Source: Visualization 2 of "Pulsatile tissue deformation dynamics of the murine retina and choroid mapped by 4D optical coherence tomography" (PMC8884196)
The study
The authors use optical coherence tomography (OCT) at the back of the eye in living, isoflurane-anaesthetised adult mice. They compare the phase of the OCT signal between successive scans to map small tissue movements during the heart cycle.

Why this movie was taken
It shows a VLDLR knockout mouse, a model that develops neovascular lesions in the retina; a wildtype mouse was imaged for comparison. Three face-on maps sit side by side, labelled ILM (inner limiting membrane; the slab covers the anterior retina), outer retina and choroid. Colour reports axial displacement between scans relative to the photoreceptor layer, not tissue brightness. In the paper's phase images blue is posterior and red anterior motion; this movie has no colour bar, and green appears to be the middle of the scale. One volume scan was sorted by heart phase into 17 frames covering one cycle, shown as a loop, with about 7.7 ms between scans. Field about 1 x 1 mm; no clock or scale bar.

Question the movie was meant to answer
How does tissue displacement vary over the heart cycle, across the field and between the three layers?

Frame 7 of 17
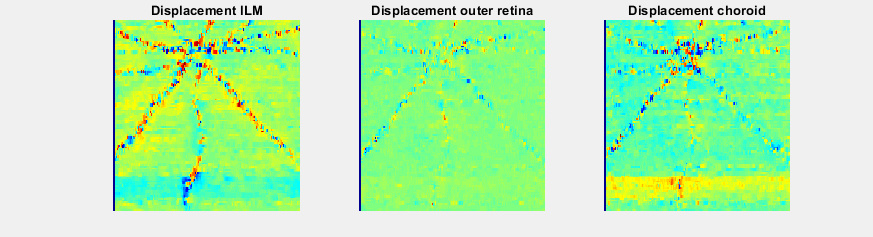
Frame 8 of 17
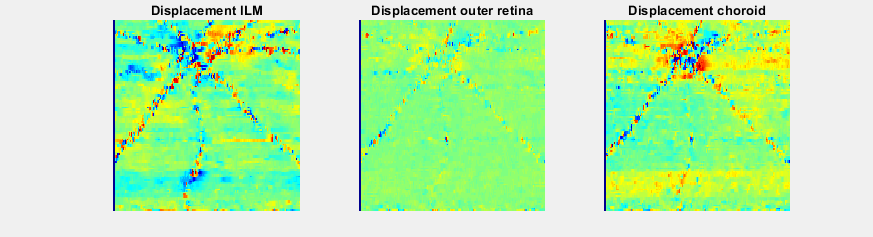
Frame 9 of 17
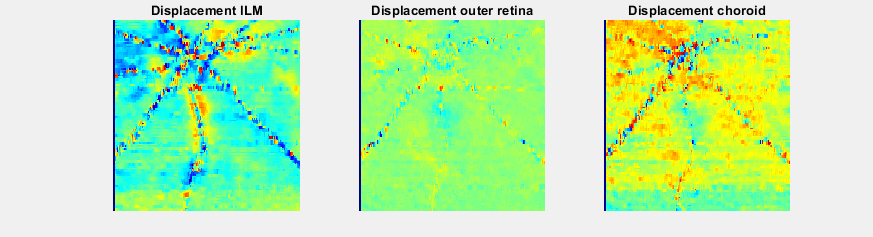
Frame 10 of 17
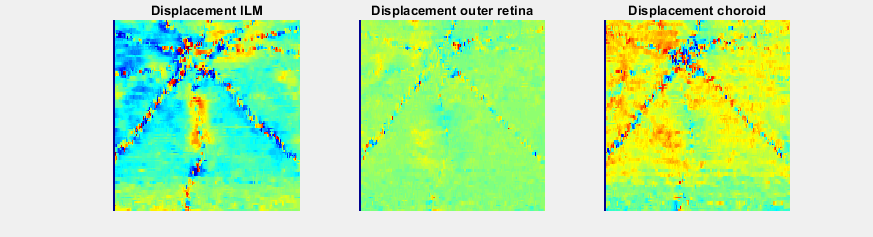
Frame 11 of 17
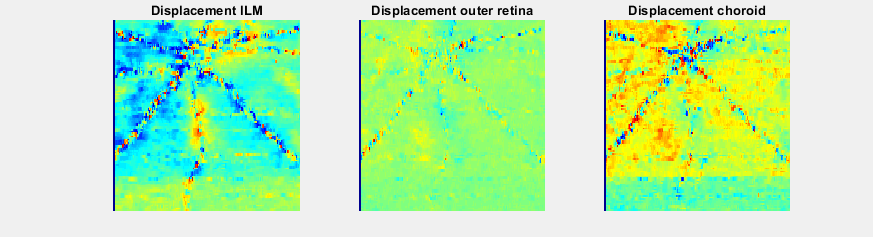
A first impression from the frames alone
One vessel reverses the sign of its wall motion along its length, as if hinged at the bend. Seen: in frames 9-12 the flanks of the upper and middle stretch move anteriorly, while the stretch beyond the bend moves posteriorly (clear in frames 9-10, already strong in frames 7-8). In the slow phase the upper flanks are posterior (frames 1-7, 14-17), while the far stretch is mostly anterior (frames 1, 14, 16). In frame 14 a small, fast posterior spot sits beside the vessel near this transition. The far stretch lies near the phase-leading lines, but those lines were also in the compressive phase, so the offset alone should give an early anterior halo there, not a posterior one. Inference: a pressurised artery may lengthen and bow, lifting one segment while the next sinks. It could also dive to another depth relative to the slab, or be two vessels, an artery and a vein, that appear joined. Pure radial distension of one uniform vessel does not predict a sign flip.

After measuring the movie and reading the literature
Retinal vessel's tissue moves oppositely past a bend
In one mouse eye, the retina beside one stretch of a vessel moves forward with each heartbeat while the retina beside its next stretch moves backward, most simply (though not proven) because the vessel lies at different depths on either side of a bend.

The sighting is right, in 1 vessel of 1 eye; the mechanism could not be tested directly, because no cross-section, angiogram or flow direction of this vessel is published.

What is seen: a vessel runs down from the nerve head, bends and continues. With each heartbeat the inner retina beside the upper and middle stretch moves forward, while that beside the stretch past the bend moves backward; between beats both do the opposite. The lower scan lines do reach their pulse earlier, so I gated every row by its own choroidal pulse. The reversal survived: both flanks forward in 9 of 9 six-row blocks above, backward in 4 of 4 (rows 148-171) below, with both stretches outside all 33 vessel-free tracks. It is visible in single frames 9-11 but not 12, and the sign is lost at the bottom edge. The frame-14 spot belongs to a row-wide disturbance.

The hinge has little behind it beyond the bend itself. A segment bowing forward should draw the outer retina with it, yet beside the upper stretch the outer retina moves backward, weakly but outside the null range. Inner and outer retina are opposed in 17 of 19 blocks along the vessel. That is what a swelling tube lying between the two layers would do. The authors' wildtype section shows such a two-signed pattern around one superficial vessel. So a face-on slab should change sign with the vessel's depth. In the rendering the diagonal vessels form ridges and mostly push tissue backward (11 of 12 flank measurements), as the far stretch does; no ridge marks the upper central stretch, and the vessel's shadow fades where the sign flips.

I therefore infer that one vessel changes depth, about 60% likely. Several measurements go against it or weaken it. The far outer-retina signal is mainly on one flank. The choroid effect is larger than the outer-retina effect. Only 4 of 7 forward patches in the two movies show backward outer retina. The outer-retina evidence lies beside a lesion, where the reference layer may be poor. An artery and a vein meeting at the bend is the main rival: both stretches have zero lag to the choroidal pulse, but 7.7 ms frames may not separate them.

The paper plots the reversal (Figs 5d, 6) and does not discuss it; its text concerns the lesions. Human work describes pulsatile expansion around retinal vessels, and diving vessels are known in this mutant. This is a new case of known vessel-driven deformation. The useful point is a caution: opposite halo colours in a face-on map need not mean opposite wall motion.

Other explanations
Artery and vein apparently joined, or a branch point: about 18%. For: shadow gap and a thin dark branch at the flip; both phases invert. Against: both stretches have zero lag to the local choroidal pulse at 1-frame (7.7 ms) resolution and the trace is continuous in the variance map. Neither excludes it: an artery and vein could be in phase at this resolution. The decisive tests, flow direction and angiography, cannot be run here.

Bowing or hinge of one artery: about 10%. For: the flip coincides with a bend. Against: a forward-bowing segment should draw the outer retina forward or leave it, whereas it moves backward relative to the photoreceptors. The ILM-minus-outer-retina difference (+0.54 upper, -0.21 far) does not discriminate, because bowing would also stretch tissue behind the vessel. So the case against rests on the small outer-retina signal beside a lesion. No pivot is seen, but some bowing is not excluded.

Lesion mechanics (altered retina beside the upper stretch): about 7%. For: the lesion abuts that stretch, where the photoreceptor reference may be unreliable. Against: the ILM halo is on both sides and far larger than the outer-retina signal; wildtype also has forward patches.

Timing, reference-layer or Doppler artefact: about 5%. Per-row gating and 33 null tracks argue against timing; a reference error shifts all slabs equally, so cannot give +0.46 and -0.08 together; Doppler contaminates the core, but the sign holds at 9-13 px (about 50-70 um).

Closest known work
Nearest: PMC8884196 (opened, the source): same frames and a two-signed vessel section; what is left as new is only the quantified along-vessel reversal in this 1 vessel and the depth reading of it.
PMC8606136 (passages opened): phase OCT in human retina; nerve-fibre tissue expands around arteries with the pulse, and veins first shrink slightly. Same kind of deformation; no reversal along one vessel in the passages read.
PMC5562765 (passages opened): rat; time-gated chorioscleral pulsation with local hot spots over large vessels; not retinal-vessel halos.
PMC12904560 and PMC5053493 (passages opened): diving neovascular segments and retinal-choroidal anastomoses in VLDLR mice; make unusual depth plausible; wall motion not mapped in the passages read.

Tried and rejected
Early timing of lower lines as the cause: rejected by per-row gating. Chance texture: both stretches lie outside 33 null tracks. ILM-minus-outer-retina difference as an argument against bowing: withdrawn, bowing predicts it too. Frame-14 spot as part of the hinge: rejected. Depth rule as general: not supported, 4 of 7 patches. Peculiar to VLDLR: forward patches also occur in wildtype, but the along-vessel flip was not tested there. Could not be run: depth sections, flow direction, angiography; figure files were not readable in the sandbox.

